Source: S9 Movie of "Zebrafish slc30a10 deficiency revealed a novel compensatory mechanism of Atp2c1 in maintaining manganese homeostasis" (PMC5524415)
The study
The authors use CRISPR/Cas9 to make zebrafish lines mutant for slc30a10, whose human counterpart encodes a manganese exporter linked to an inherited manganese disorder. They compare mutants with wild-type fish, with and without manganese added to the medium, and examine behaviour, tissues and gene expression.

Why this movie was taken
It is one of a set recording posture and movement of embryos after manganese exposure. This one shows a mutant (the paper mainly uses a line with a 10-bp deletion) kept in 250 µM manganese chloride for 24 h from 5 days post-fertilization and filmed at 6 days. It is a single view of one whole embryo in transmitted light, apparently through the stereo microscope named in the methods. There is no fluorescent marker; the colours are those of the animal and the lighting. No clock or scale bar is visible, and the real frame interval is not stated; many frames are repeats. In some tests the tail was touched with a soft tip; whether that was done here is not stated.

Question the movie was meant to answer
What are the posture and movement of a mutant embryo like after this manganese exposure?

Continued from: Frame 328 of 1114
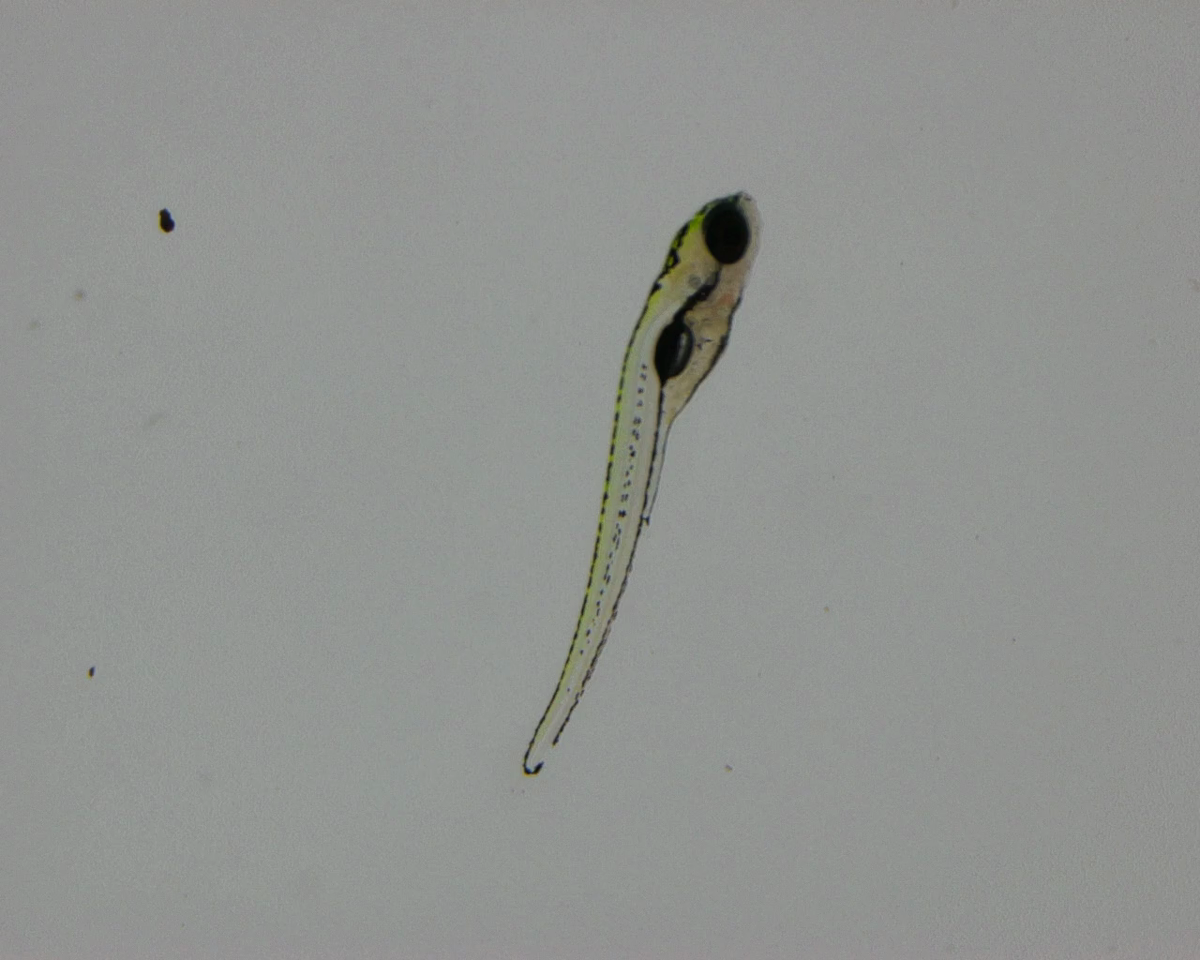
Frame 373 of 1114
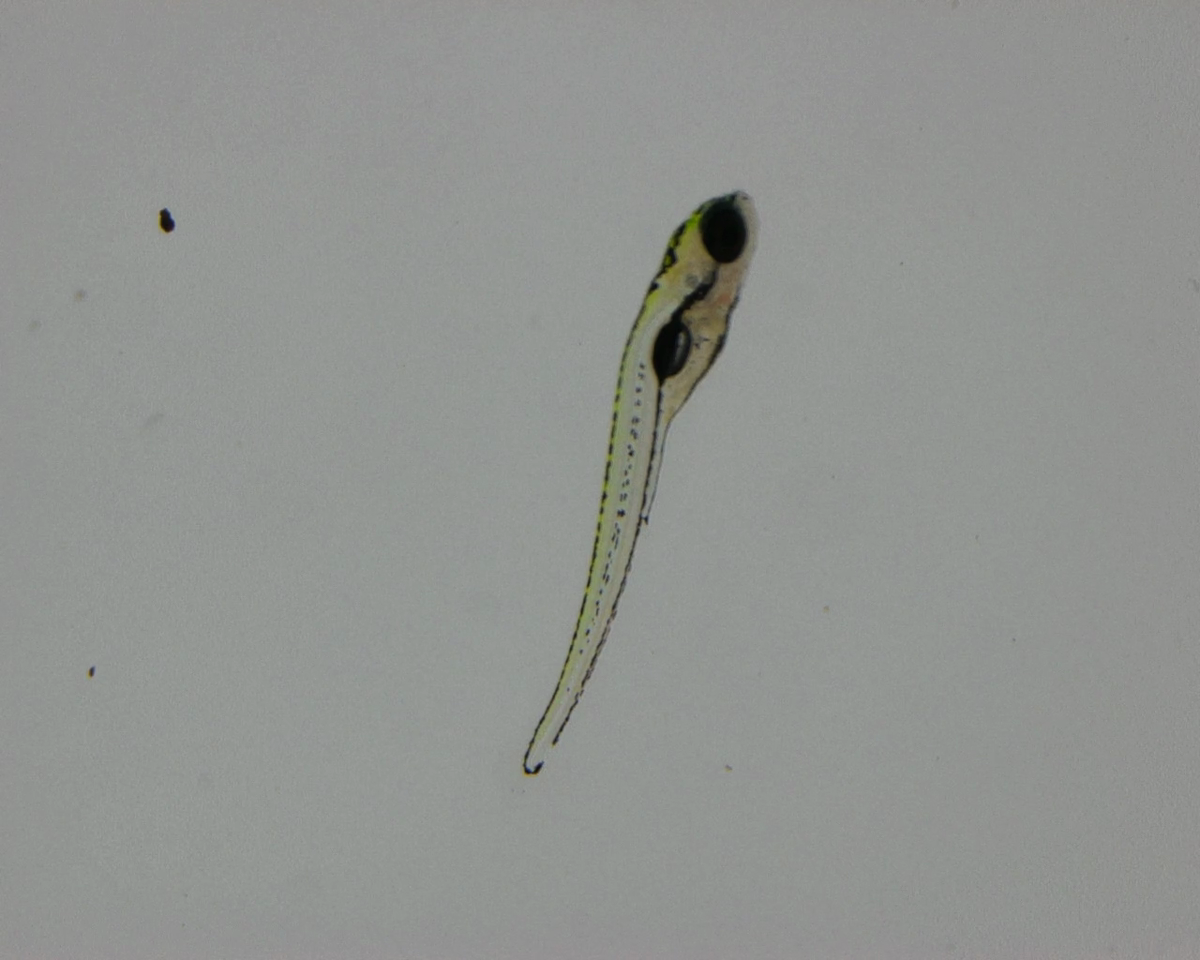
The larva rests on its flank with only two small steps of its front half, and no swim bout or righting attempt. The eye and swim bladder step toward the back side, hold nearly still for a while, and step again, by about 5% of an eye's width in all, while the tail tip stays fixed and the trunk bend is unchanged.

Holding between discrete steps fits occasional weak contractions of trunk or fin muscle at least as well as a slow pivot pushed by water. The swim bladder keeps its size, so changing buoyancy is not an obvious cause. The uncorrected roll is still the stronger sign that balance sensing, central drive or muscle output is impaired, and one untouched-looking animal cannot tell which, or attribute it to manganese.

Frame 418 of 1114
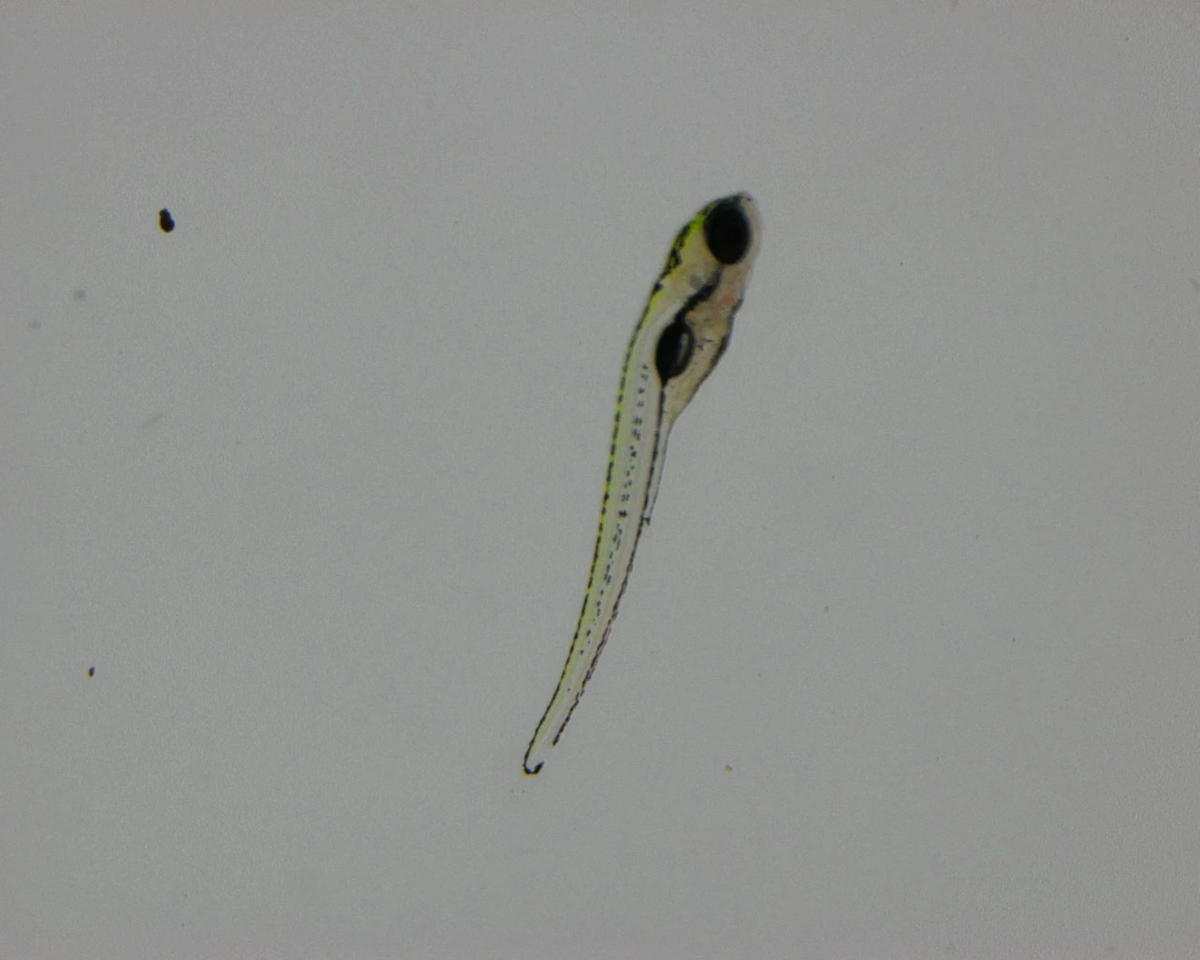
The larva stays on its flank while its front half makes small steps either way, then two quicker ones toward the belly side, probably brief weak muscle contractions. The net shift of the eye is about 7% of its own width, the swim bladder moves nearly as far, and the tail tip stays put, so the body again swings about its tail. The head outline and ear soften as this happens, but nearby particles stay sharp, so the animal itself is moving.

Most of the shift falls in the last two steps, each about as large as the earlier flicks. Isolated motor bursts would explain this, although a pulse of water movement could do the same. Either way, no alternating swim strokes or roll toward upright follow, so any surviving motor output still isn't restoring posture.

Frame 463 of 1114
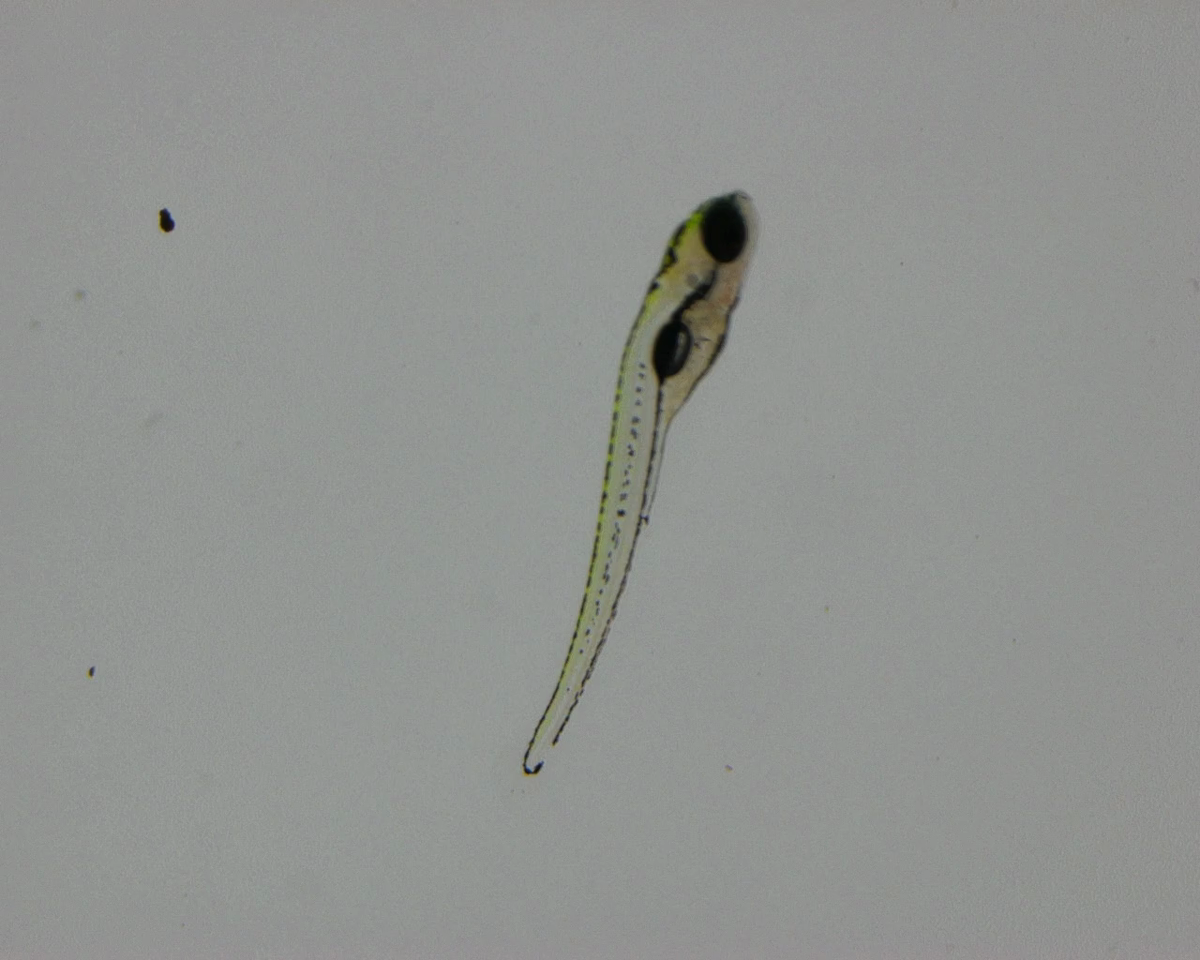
The larva is still on its flank and its front half flicks both ways before ending further toward the back side, with no swim bout or righting attempt. The eye steps back, forward and back again, finishing about 6% of its width nearer the back; the swim bladder moves slightly less and the tail tip stays fixed. The last step is the largest and leaves the back stripe and flank melanophores softer, so the head was still moving in that picture.

Repeated reversals fit a weak tremor-like movement about the resting tail better than one nudge followed by a slow passive return, though water movement could still explain them. The paired melanophores run together only because of this softening, so they give no evidence of a roll. The back is no closer to uppermost, so the postural correction is still missing.

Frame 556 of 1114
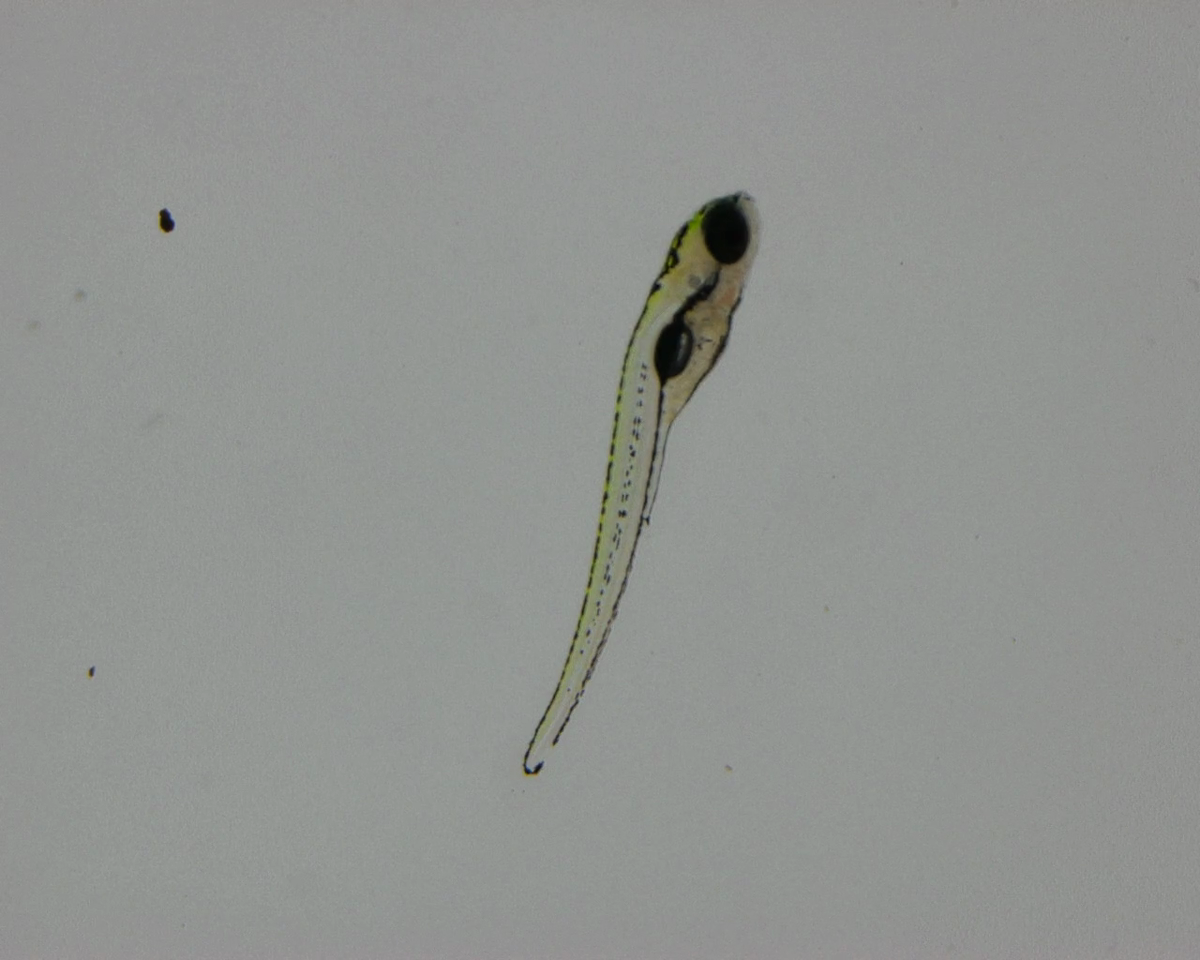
The larva stays on its flank, flicks a little to and fro, and then steps toward the belly side without swimming. The eye dips toward the back and returns; it then steps belly-ward by about 4% of its width in one smeared picture and holds there while the outlines sharpen. The swim bladder moves with it and the tail tip stays put.

The sequence of abrupt smear, new position and calm repeats the earlier jerks on a smaller scale, and fits a brief weak trunk or fin contraction; a water pulse could look similar. The flank melanophores end up clearly paired because the body is now still, as in the earlier calm spell, so their doubling need not mean that the larva has rolled. No righting follows.

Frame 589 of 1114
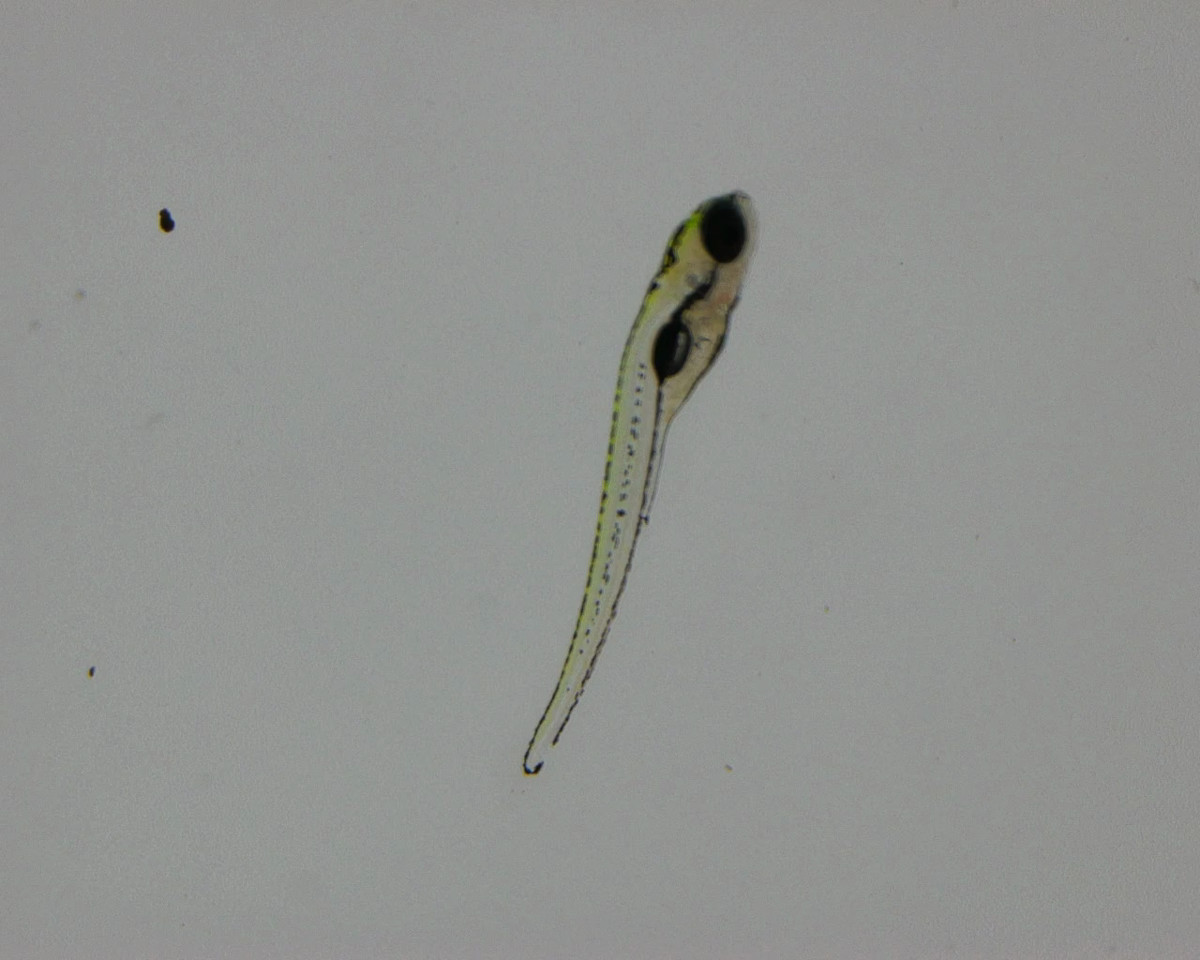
The larva's front half moves back, forward and back again, ending nearer the back side, with no swim bout or righting attempt. The eye finishes about 5% of its width from where it began, the swim bladder moves slightly less, and the tail tip is fixed. The back stripe, head outline and flank melanophores all soften by the end, so the animal is still in motion and the apparent merging of the pairs is smear.

Such quick reversals are not what a body passively settling after one nudge would do; a weak tremor of trunk or fin muscle explains them more easily, though moving water could too. The movements come and go around the same side-lying position, so the larva stays on its flank and does not gradually work its back uppermost.

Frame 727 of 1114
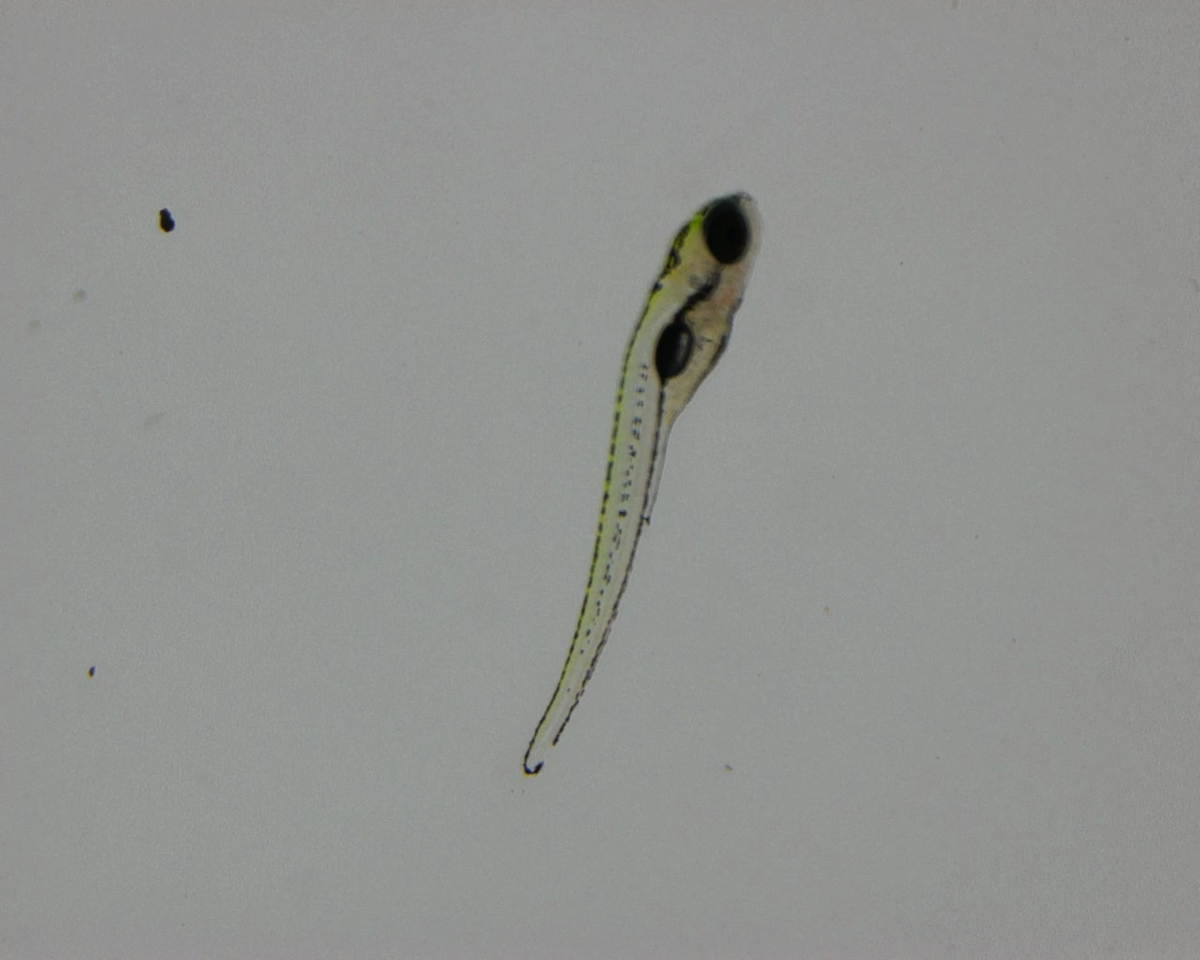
The larva, still on its flank, swings its front half slowly out and back without swimming or righting itself. The eye first works toward the back side by about 5% of its width, in uneven steps with small reversals; it then returns and overshoots toward the belly side, about 10% in all. The swim bladder moves somewhat less and the tail tip stays in place. Smear of the front trunk grows during the return.

Two timescales are therefore mixed: a slow sway of the whole front half and quicker flicks on top of it. Water or drift about the resting tail could carry the slow sway, while weak tremor-like trunk or fin activity would suit the flicks. If motor neurons drive any of this, their output is too weak to propel the body: no alternating strokes follow, and the balance system still produces no visible turn toward a back-uppermost posture.

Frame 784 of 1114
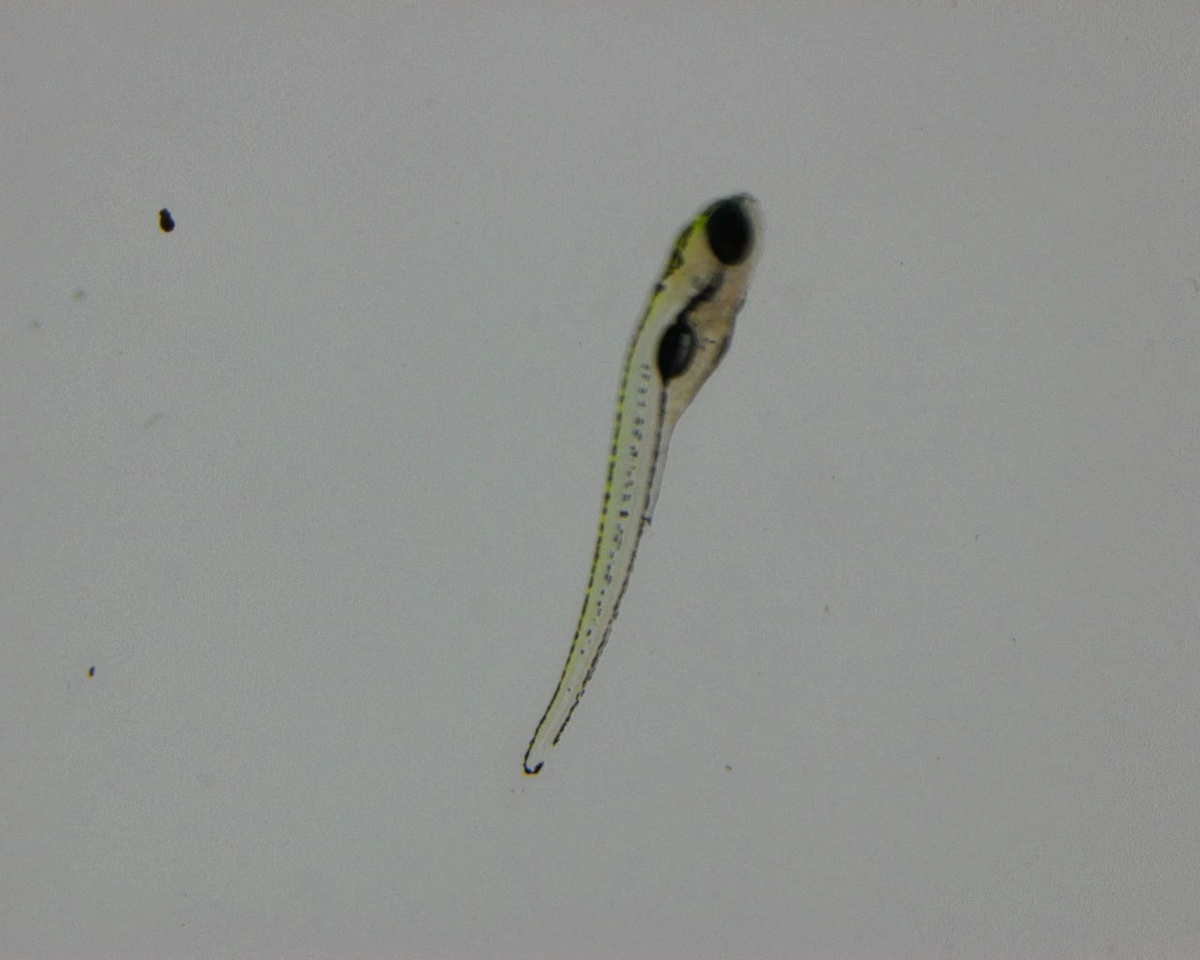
The larva flicks back and forth on its flank and then jerks toward the belly side, without a swim bout or righting attempt. The eye first alternates by about 2 to 4% of its width; the final step is about 6%, with the swim bladder moving slightly less and the tail tip fixed. The head, back stripe and flank melanophores smear in that last picture while nearby particles stay sharp, so the animal is moving as it is taken.

A larger movement arising from ongoing small flicks fits trunk or fin muscle activity that is waxing, though a pulse of water could do the same. Nothing here shows a lasting roll. Whatever moves the larva, its balance system still produces no visible correction toward a back-uppermost posture.

